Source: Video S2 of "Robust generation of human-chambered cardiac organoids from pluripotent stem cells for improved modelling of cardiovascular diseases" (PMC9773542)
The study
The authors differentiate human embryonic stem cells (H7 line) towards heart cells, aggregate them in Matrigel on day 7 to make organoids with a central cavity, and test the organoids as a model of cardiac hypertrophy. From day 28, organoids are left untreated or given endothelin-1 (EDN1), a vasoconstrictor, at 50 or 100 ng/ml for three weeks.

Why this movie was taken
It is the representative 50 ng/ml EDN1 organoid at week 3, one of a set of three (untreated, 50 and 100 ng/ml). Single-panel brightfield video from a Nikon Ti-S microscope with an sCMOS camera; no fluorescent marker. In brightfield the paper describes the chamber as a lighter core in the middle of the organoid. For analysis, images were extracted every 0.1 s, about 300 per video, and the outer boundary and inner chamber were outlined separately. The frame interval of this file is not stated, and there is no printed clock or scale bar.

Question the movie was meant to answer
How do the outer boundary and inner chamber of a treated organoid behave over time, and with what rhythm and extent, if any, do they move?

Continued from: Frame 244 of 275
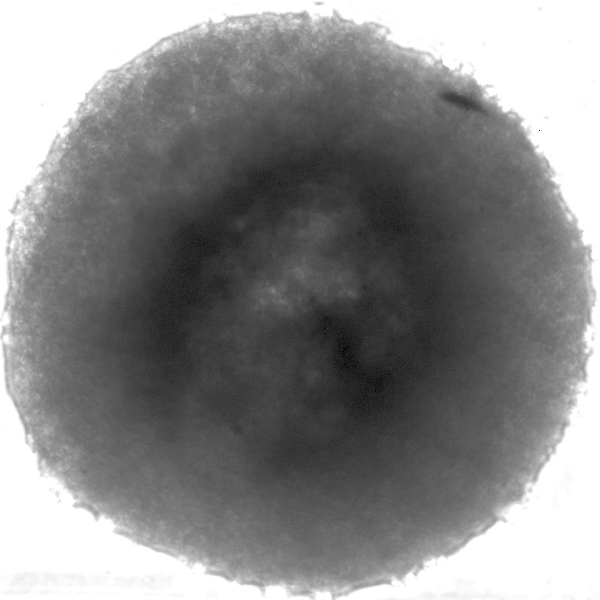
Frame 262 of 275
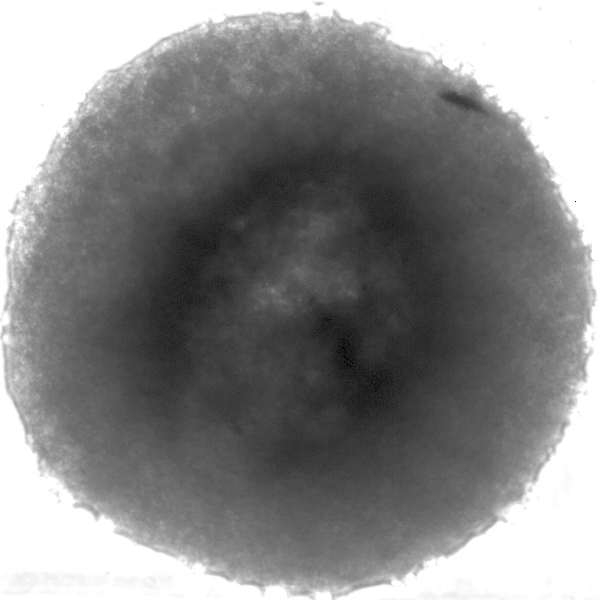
The organoid pauses longer a second time, then beats. The wall stays at rest until about frame 253 and peaks at frame 255, 31 frames after the last beat instead of the usual 25-26, and by now only about a tenth of the movement is left. The rim beside the strand's base pulls in as far as it did after the normal intervals.

This pause is about the same length as the earlier long one, again roughly a quarter longer than normal and far short of a doubled interval. Two pauses of similar length suggest that the pacemaker switches to a second, slower cycle length rather than drifting, for example when another site takes over for one beat or an extra, unseen depolarisation resets the clock. Two events are too few to be sure. The beat after the pause is not strengthened.

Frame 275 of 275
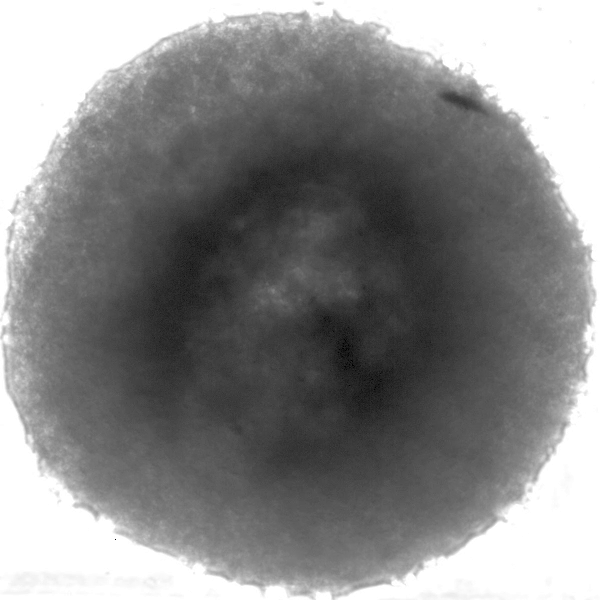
The organoid ends the recording at rest, 20 frames after its last beat. The bright core patches, the bend of the intruding strand and the outer rim are all in the positions they held at the start, so ten beats have left the tissue with no lasting change in shape: the resting outline has altered by less than a tenth of a percent in area.

Both boundaries follow one rhythm. The outer boundary contracts by about 0.6% in projected area, and the chamber region shifts with it while drawing together only slightly. At the paper's 0.1 s spacing, if it applies, the ten beats come at about 22 per minute, with eight pauses near normal or slightly varied and two of them a quarter longer counted among the nine intervals only if the last is included. The muscle is thus excitable, coupled and able to relax, but its stroke is small and uneven around the wall.

Hypertrophy remains an inference from the treatment, and linking the rate or the small stroke to EDN1 needs untreated organoids and replicates.

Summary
The organoid beats spontaneously throughout. Its wall contracts ten times, with peaks at frames 11, 36, 63, 89, 121, 147, 172, 198, 224 and 255, and rests without extra twitches in between. At each beat the tissue pulls in over two or three frames, recoils mostly within four or five, and then creeps back through the last few percent. This is what cardiomyocytes would do if a conducted action potential released calcium and activated myosin, though neither is imaged. The movement is uneven: the scalloped flank beyond the intruding strand travels farthest, the flank opposite the strand moves least, and the flank across the core from the dark body bulges slightly outward. Stroke and resting shape stay the same from beat to beat. EDN1 causes hypertrophy in other human embryonic stem-cell-derived cardiomyocytes (PMC6614165), but this movie does not show cell size.

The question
The movie answers most of it. The outer boundary loses about 0.6% of its projected area at each beat (0.52-0.61%); the most mobile part of the rim moves about 1% of the organoid's radius, partly sideways. The chamber region moves in the same beats, shifting by about 0.35% of the radius toward the flank opposite the strand. Its features also draw together by about 0.3% in area, which is small and near the limit of measurement, and the diffuse chamber border itself cannot be outlined that finely. Seven of the nine intervals are 25-26 frames and two are 31-32 (frames 89-121 and 224-255). If frames are 0.1 s apart, that is a beat every 2.5-2.6 s with two pauses of 3.1-3.2 s, about 22 per minute. The untreated organoid's movie also holds about ten beats, and that of the 100 ng/ml organoid 17, but frame spacing is unstated and each is a single organoid, so no dose effect follows.

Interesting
1. The pacemaker keeps a nearly constant interval but twice lengthens it by about a quarter, to almost the same length. That is too short for a dropped beat, so a shift of pacemaker site or a reset of its clock is possible. The timing is certain, the cause is not. The beats after the pauses are no stronger. Longer recordings with voltage or calcium mapping would test it.

2. One part of the wall bulges outward and thickens while the scalloped flank pulls in and narrows, in all ten beats. Movement also starts earliest beside the dark body and about one frame later on the far flank. Weak or late-activated muscle, unaligned fibres or uneven attachment could explain this. The pattern is well supported, the explanation is a guess. Calcium mapping followed by sections stained for troponin and fibrosis would test it.

3. The dark strand in the pale core moves with every beat by about half a percent of the radius, without measurable shortening, and returns. It is therefore attached tissue, or held by tissue, rather than loose debris; whether it contains muscle is unknown. Optical sections stained for troponin would show it.

